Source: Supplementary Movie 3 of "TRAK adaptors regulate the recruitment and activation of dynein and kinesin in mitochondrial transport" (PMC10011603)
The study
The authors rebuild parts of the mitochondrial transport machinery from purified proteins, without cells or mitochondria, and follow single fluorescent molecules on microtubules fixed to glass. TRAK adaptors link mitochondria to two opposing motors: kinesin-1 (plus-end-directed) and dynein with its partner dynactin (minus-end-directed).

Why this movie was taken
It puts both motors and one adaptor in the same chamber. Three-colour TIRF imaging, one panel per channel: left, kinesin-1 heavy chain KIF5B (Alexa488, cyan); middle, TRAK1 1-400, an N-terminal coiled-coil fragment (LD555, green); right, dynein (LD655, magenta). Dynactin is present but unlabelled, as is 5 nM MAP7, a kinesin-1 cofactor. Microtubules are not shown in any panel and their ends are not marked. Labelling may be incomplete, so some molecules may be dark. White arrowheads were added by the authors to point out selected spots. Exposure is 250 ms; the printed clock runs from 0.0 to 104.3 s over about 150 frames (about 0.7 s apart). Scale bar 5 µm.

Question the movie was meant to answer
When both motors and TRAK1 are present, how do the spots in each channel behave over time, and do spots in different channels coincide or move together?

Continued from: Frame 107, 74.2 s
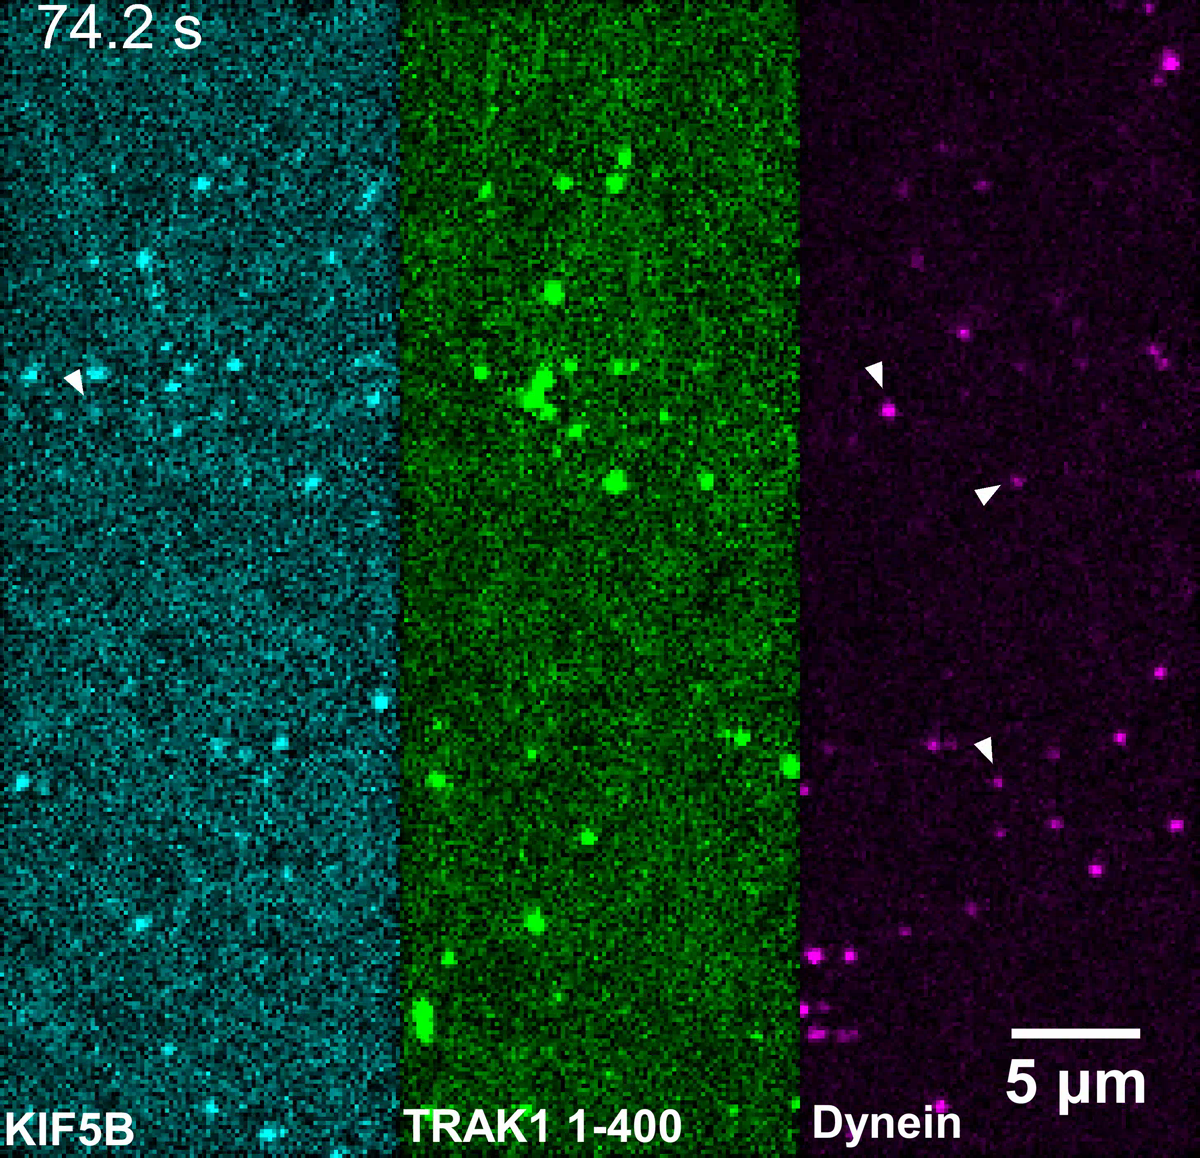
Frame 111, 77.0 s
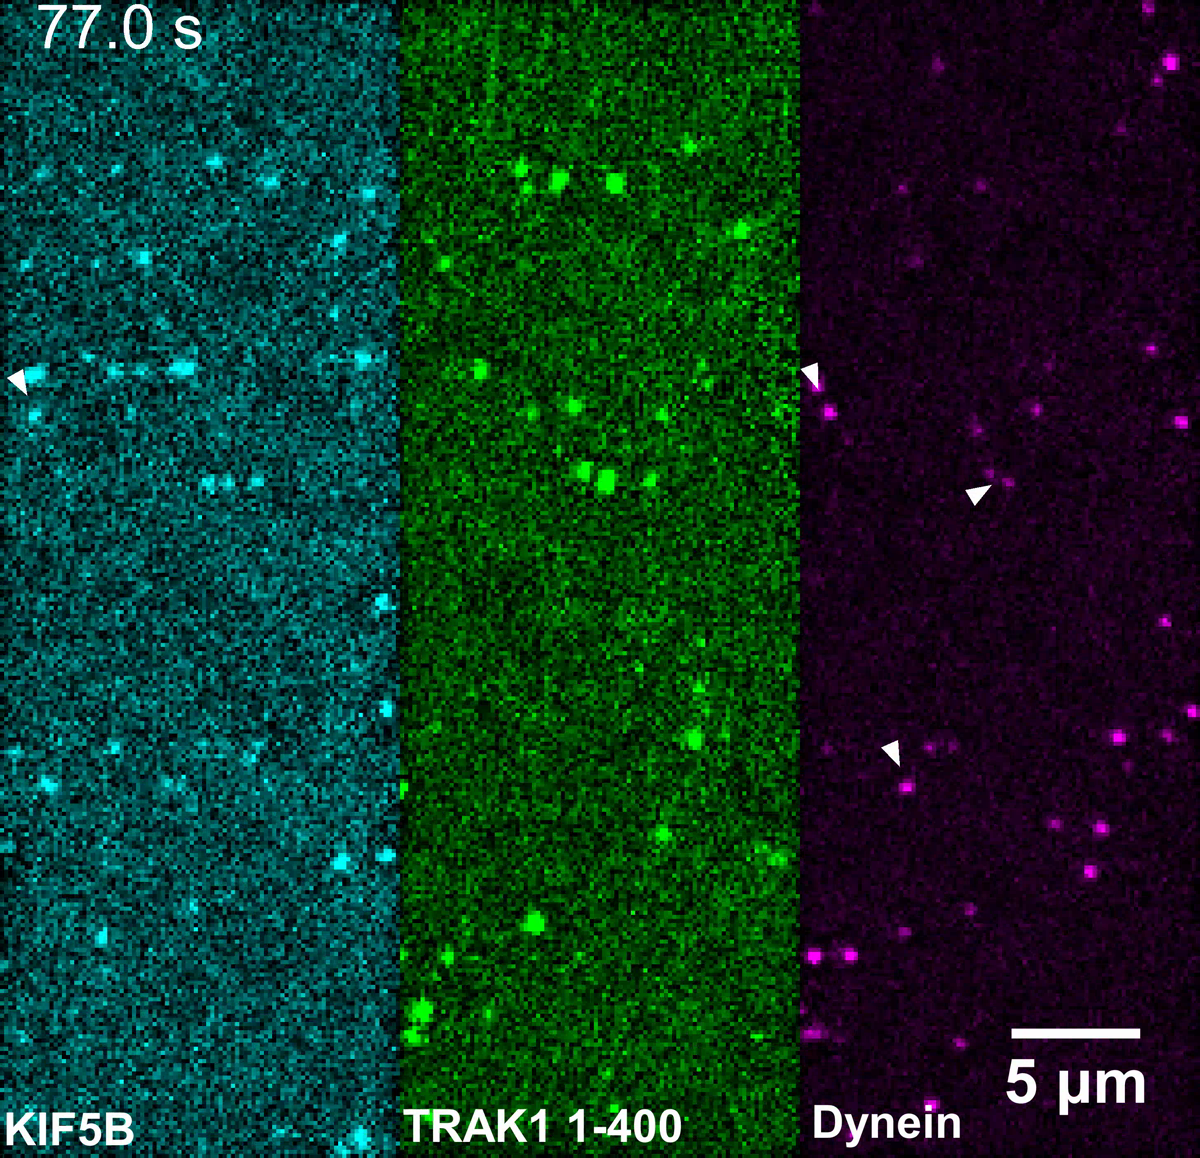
TRAK1's slow dynein complex is being caught by the KIF5B-TRAK1 pair behind it. TRAK1 and KIF5B in the pair advance together by about 2.1 µm at 0.75 µm/s, while TRAK1 and dynein ahead manage only about 0.35 µm, halving the gap to 1.8 µm. At 77.0 s, a KIF5B also coincides with the slow complex. That would suit kinesin pulling against dynein, but one sighting may be a chance landing. Beside it, another TRAK1-dynein pair appears by 76.3 s, perhaps landing preassembled.

On the original row, KIF5B and dynein continue another 2.3 µm at about 0.85 µm/s. The joint run is now about 14 µm, still without visible TRAK1. The lower dynein also continues, 3.5 µm at 1.3 µm/s, without a clear partner.

The TRAK1-dynein pair that ran against the traffic on the row above stops by 74.9 s, after about 4.5 µm, and its TRAK1 is no longer matched at 75.6 s while a dynein lingers. The bright TRAK1 cluster has gone, as expected of an aggregate drifting in solution.

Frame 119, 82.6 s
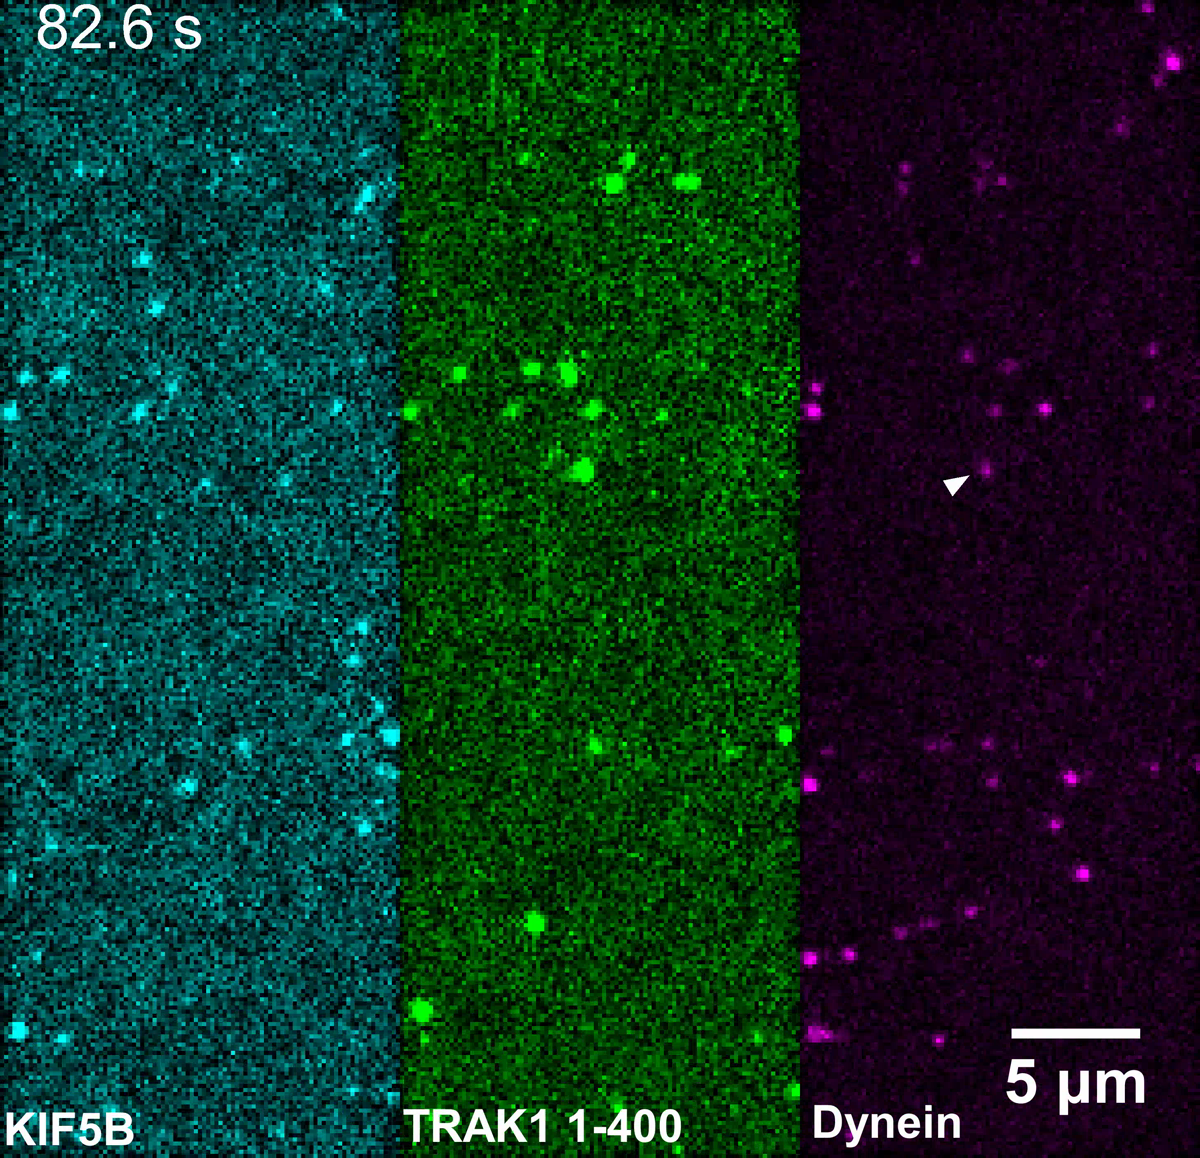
TRAK1's faster KIF5B pair overtakes the slow TRAK1-dynein complex without collecting it. The pair merges with it by about 79.1 s, then apparently emerges ahead and turns steeply toward the row above. From 80.5 to 82.6 s, KIF5B and TRAK1 climb together at about 1.2 µm/s, with no clear dynein. Kinesin probably drives this pair, along a bend or crossing microtubule.

TRAK1 and dynein in the slow complex gain only about 0.9 µm in 5.6 s and begin the same climb. KIF5B coincides with them until about 79.1 s, while they barely move; most of their advance follows, with no KIF5B aligned. Visible kinesin is therefore not required, though bleached kinesin or active dynein could be pulling.

KIF5B and dynein on the upper row reach the field edge by about 77.7 s, and the marked lower dynein by about 79.8 s. TRAK1 coincides with the latter only once. At the upper row's end, all three proteins coincide by 82.6 s, only a candidate complex.

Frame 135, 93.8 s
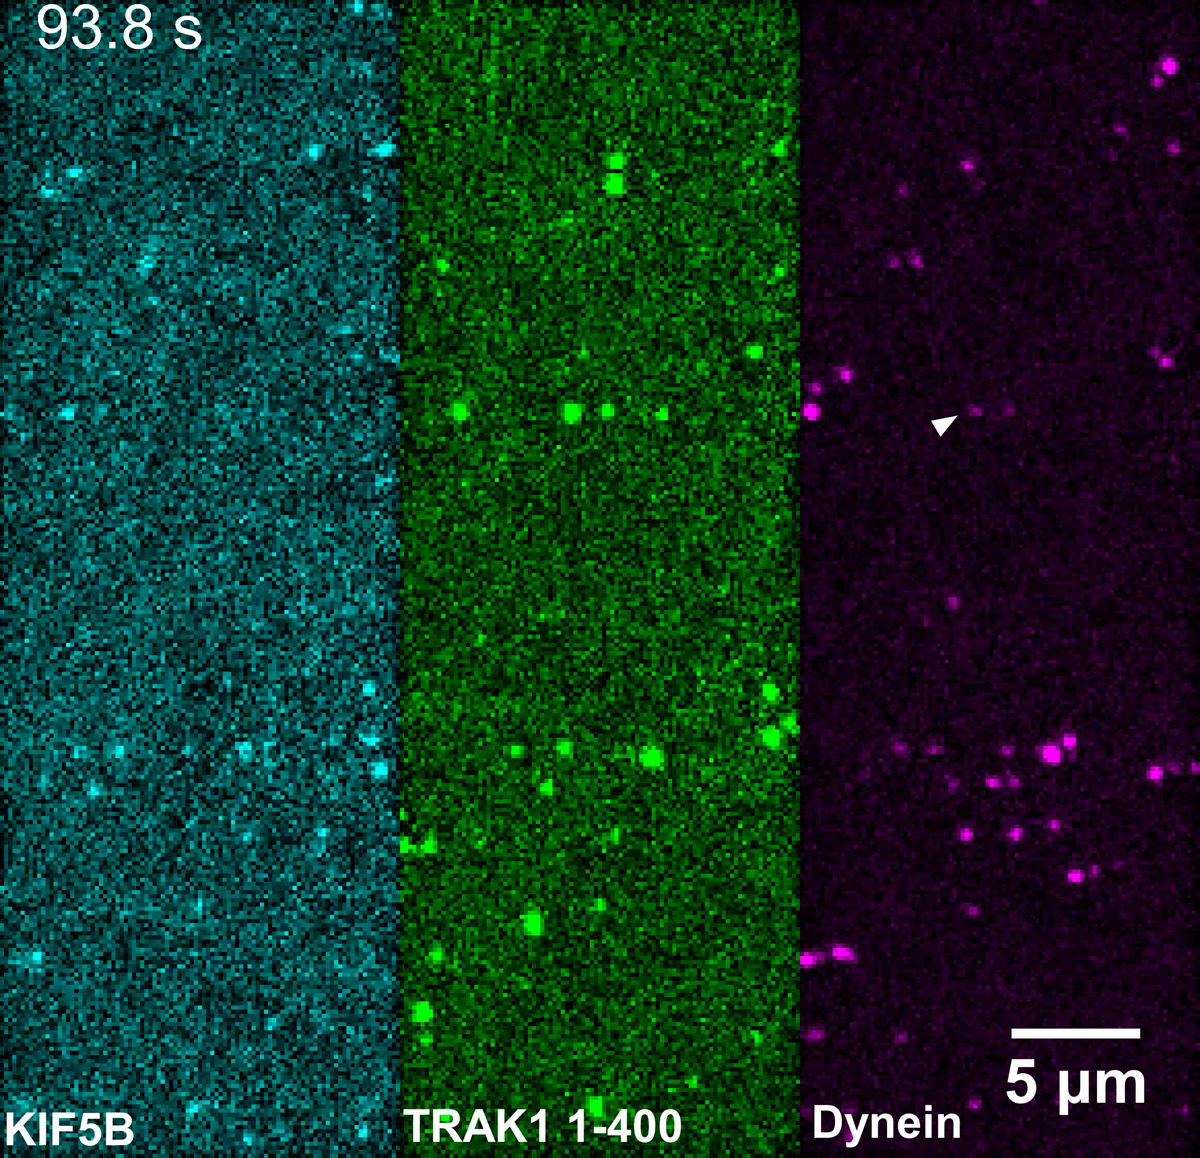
TRAK1 keeps its dynein through a long, slow, one-way run. The marked complex climbs another 2.4 µm or so by 93.8 s, at about 0.2 µm/s, and reaches the row above, with dynein still on TRAK1. Such steady progress argues against free diffusion. No KIF5B stays aligned. The KIF5B-TRAK1 pair took the same climb in the same direction, continuing to 84.7 s at about 1.1 µm/s, so a dark, hindered kinesin is likelier than weakly active dynein, unless two antiparallel microtubules share the path. Slowness does not require visible dynein, because another TRAK1 on the upper row creeps about 2 µm at 0.18 µm/s without it, with KIF5B close by at several times. On that row a second TRAK1-dynein complex creeps about 0.4 µm the opposite way, against its traffic, so a few complexes may feel dynein pulling.

The three-protein candidate at that row's end loses TRAK1 by 84.7 s while dynein stays, so co-transport is not supported there.

In the lower cluster, a KIF5B-TRAK1 pair runs about 10.5 µm at 0.95 µm/s without co-moving dynein. On the row just below, another TRAK1-dynein pair runs the opposite way from 86.1 s, about 2.8 µm at 0.37 µm/s, along the line where TRAK1 and KIF5B converged earlier. Nearby, dyneins become more numerous, and one coincides with a parked TRAK1 from about 90.3 s, so association again does not ensure movement.

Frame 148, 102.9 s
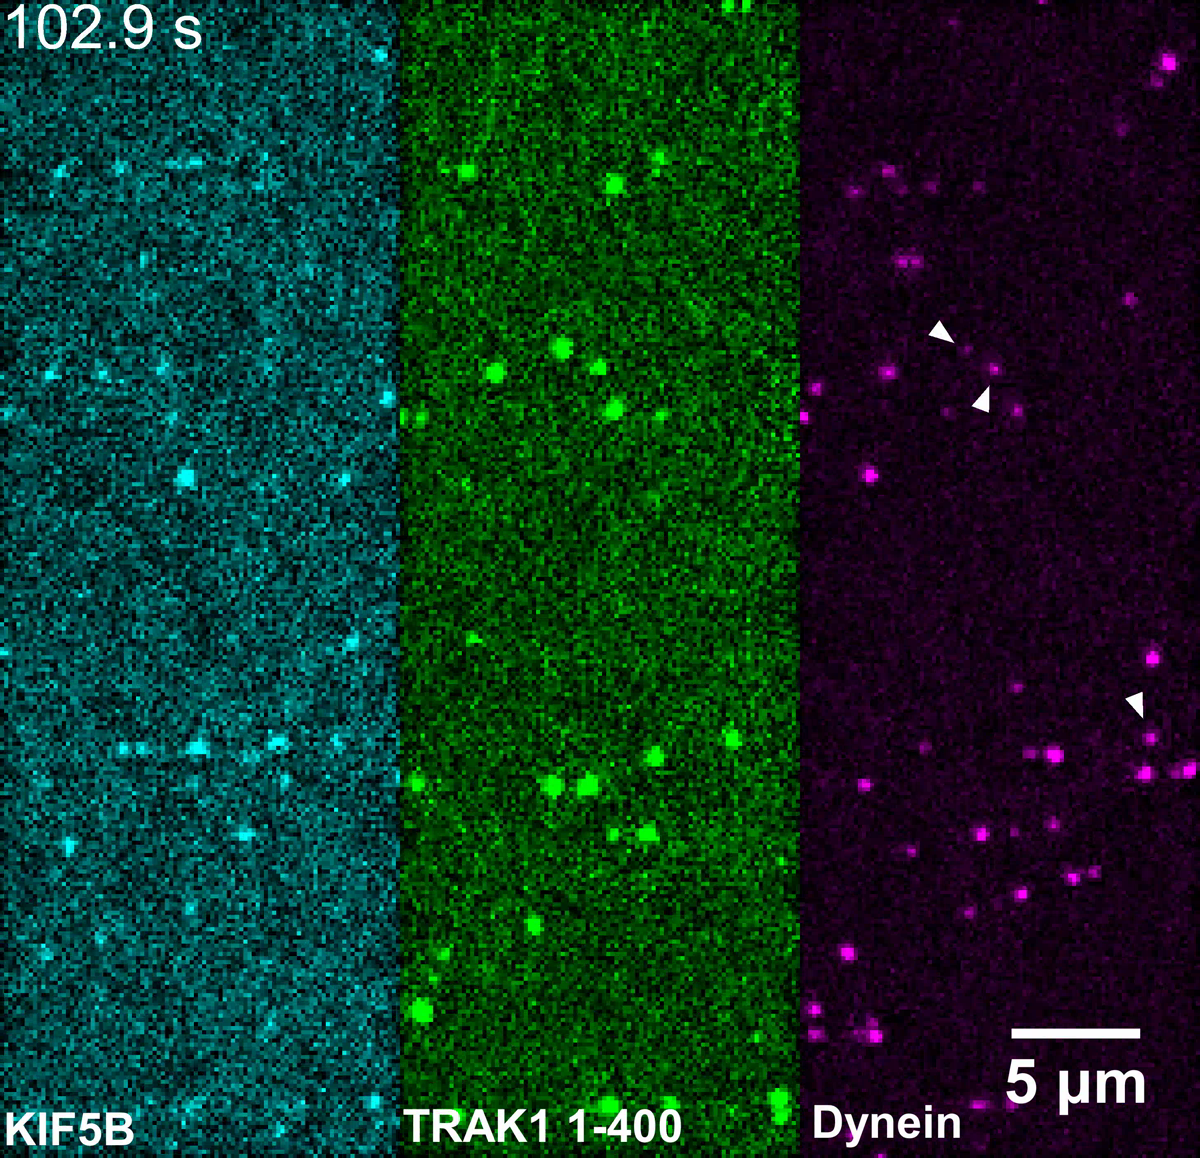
TRAK1 and dynein travel together in at least three complexes that differ about fourfold in speed, so simply carrying dynein does not make transport slow. The slow complex crosses the row it had reached and climbs another 2.5 µm at about 0.27 µm/s, without KIF5B. On a nearby upper row, a TRAK1-dynein pair that entered just before the interval runs on at about 1.1 µm/s, about 10 µm, and a dim KIF5B trails it by the usual lag, making this a third three-protein run. From 96.6 s, the marked TRAK1-dynein pair follows it for about 7 µm at 1.1 µm/s without visible KIF5B. Shared direction and speed suggest that a dark kinesin drives the marked pair too.

In the lower cluster, the TRAK1-dynein pair creeping the opposite way continues to about 97 s; dynein is then lost, and from 98.0 s the TRAK1 runs back along nearly the same line at about 1.2 µm/s. This is an apparent reversal, probably a switch to an overlapping antiparallel microtubule, or release from dynein.

Above it, KIF5B and TRAK1 advance together at about 0.5 µm/s from 101.5 to 102.9 s. The marked dynein follows 0.6-1 µm behind, closing the gap, so it is not convincingly in their complex.

On a row below, a TRAK1 runs the opposite way for about 9.5 µm at 1.05 µm/s. KIF5B coincides by 102.9 s but cannot be followed throughout, so kinesin is a plausible, unproven driver.

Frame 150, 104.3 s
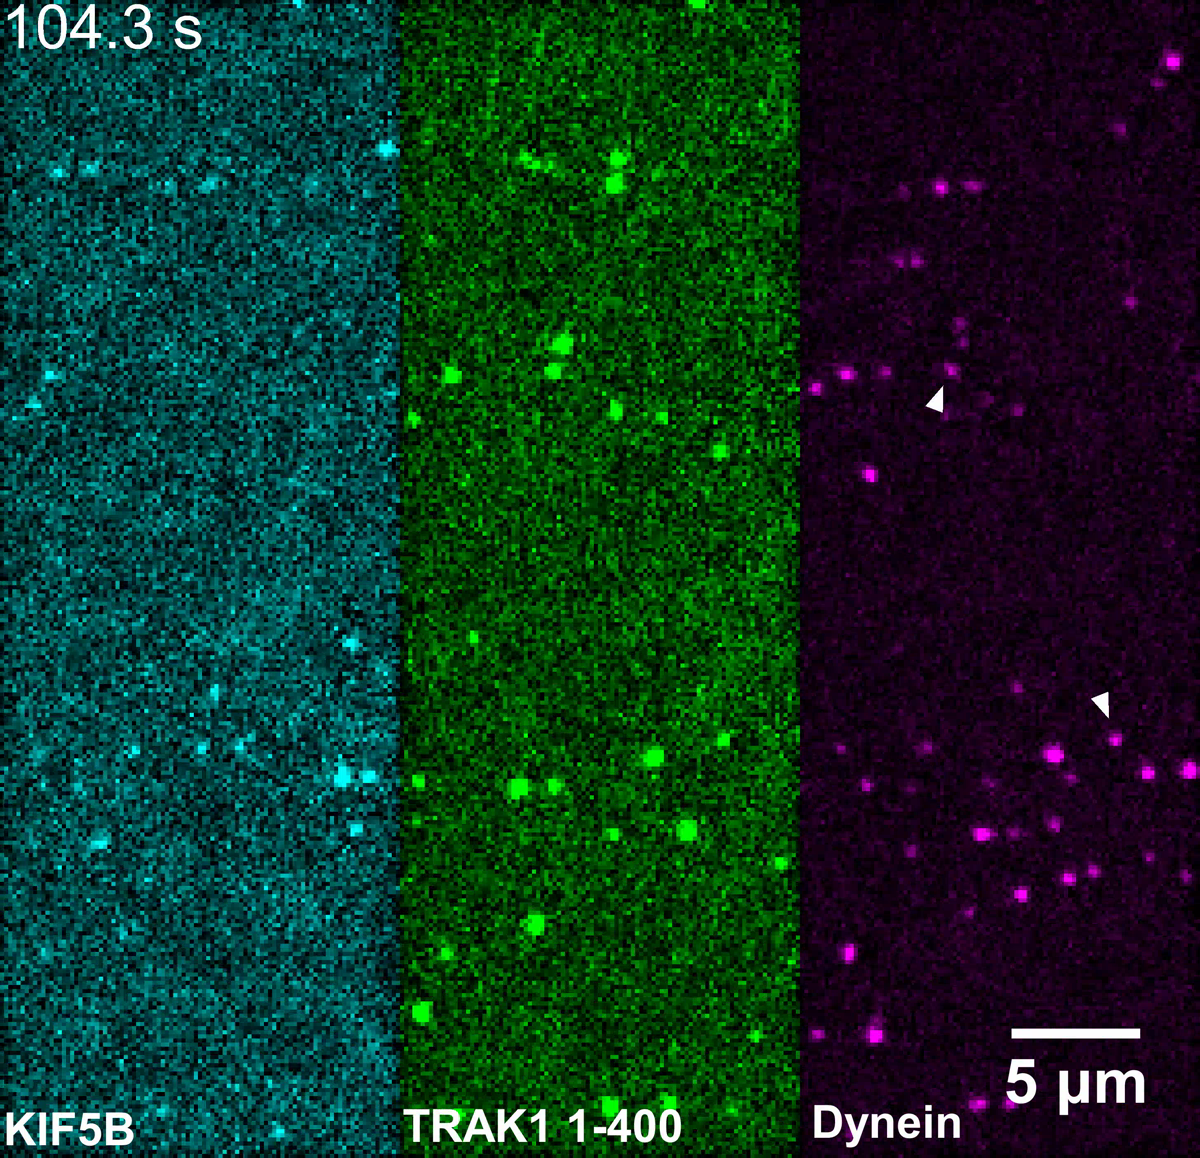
TRAK1 keeps fast and slow dynein complexes going to the end of the record. The marked fast TRAK1-dynein pair advances another 1.7 µm at 1.2 µm/s, for a joint run of nearly 9 µm, still with no clear KIF5B. Ahead of it, the three-protein complex also runs on, 1.7 µm farther with a KIF5B just behind or beside it, for a joint run of about 13 µm. The marked pair passes just below the slow TRAK1-dynein complex, which creeps no more than about 0.3 µm, so any obstacle at their crossing does not stop the fast pair.

In the lower cluster, the marked dynein runs about 1.4 µm at 1 µm/s, catching and slightly passing a TRAK1 that moves only about 0.4 µm. Their different speeds confirm that they are not one complex. Dark TRAK1 or kinesin could accompany this dynein.

The oppositely running TRAK1 continues at 1.1 µm/s, but KIF5B no longer visibly matches it, weakening the case for a visible kinesin driver.

Overall, the movie shows TRAK1 co-moving with either motor and sometimes both. On most rows every fast visible KIF5B run goes one way, and nearly all fast dynein runs go that way too, which points to kinesin carrying dynein toward the plus end. The main exception is the TRAK1-dynein run against the traffic at 70.7-74.2 s. Unmarked microtubule ends and incomplete labelling leave individual drivers unproven.

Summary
TRAK1 acts as a movable link between kinesin-1 and dynein, forming complexes of differing composition that walk along microtubules without a cell or organelle. TRAK1 and dynein run at least 9 µm together (2.8-11.2 s). A KIF5B-TRAK1-dynein assembly, parked since the first frame, then departs at about 13.3 s and travels one way at 1.2-1.4 µm/s for about 14 µm, with dynein traceable almost to the field edge (23-24 s). A second three-protein run follows from about 44 to 54.6 s, at 0.9 µm/s, and a third, with dim KIF5B, from about 93 s to the end at 1.1 µm/s. KIF5B-TRAK1 pairs without detectable dynein run at many times (0-5 s, 27-38 s, 50-58 s, 80-94 s), probably driven by kinesin. KIF5B and dynein cross the whole field, about 15 µm, without visible TRAK1 (61-78 s). TRAK1-dynein pairs without visible KIF5B move fast (42-53 s and 96-104 s, 1.1-1.2 µm/s) and slowly (71-104 s, 0.2-0.3 µm/s). Many motors and adaptors stay parked throughout, so binding alone does not produce transport.

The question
The movie largely answers it. TRAK1 clearly co-moves with KIF5B, with dynein and with both (13.3-23.8 s; 44-54.6 s; 93-104 s). The shared departure and path from 13.3 s are the best evidence that one complex can hold both motors. Microtubule ends are unmarked, but the traffic itself shows a direction: on almost every row all fast KIF5B runs go one way, and nearly all fast dynein-containing runs go that way too. Kinesin therefore probably carries dynein toward the plus end, as the authors' legend says of the marked runs in which dynein coincides with kinesin, and as found for TRAK2, where all 41 runs carrying both motors went plus-end-ward (PMC8319186). The lower cluster carries traffic both ways, probably on overlapping antiparallel microtubules. Exceptions exist: a TRAK1-dynein pair runs 4.5 µm against its row's traffic (70.7-74.2 s), and a lower-cluster TRAK1 turns back after losing dynein (97-98 s). Incomplete labelling means that a missing signal does not prove a missing motor, and selected runs cannot show how common each complex is.

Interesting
First, one TRAK1-dynein pair runs against all the fast KIF5B traffic on its row at 1.2-1.3 µm/s (70.7-74.2 s). It is the best candidate for dynein-driven, minus-end-directed transport. The run is secure, the driver is not: a hidden antiparallel microtubule would also explain it. Such runs should be rare without Lis1; for TRAK2 only about 3% of runs went minus-end-ward (PMC8319186). Polarity-marked microtubules and added Lis1 would test this.

Second, TRAK1-dynein complexes differ about fourfold in speed (71-104 s). Slow ones may carry a dark kinesin opposed by dynein, or weakly active dynein. The slow complex follows the same bent path, in the same direction, as fast KIF5B-TRAK1 pairs, which favours a hindered kinesin. Runs without kinesin, or with ATPase-dead dynein, would separate these.

Third, parked assemblies restart (13.3 s, 43.4-44.8 s), and in the lower cluster TRAK1 runs into a site from one side and leaves the other way (35-40 s, 97-98 s). Switching between overlapping antiparallel microtubules would explain the turns; a motor escaping an inhibited state could explain the restarts. I am confident of the restarts, less of the identity of each turning molecule. Imaging the microtubules would decide.

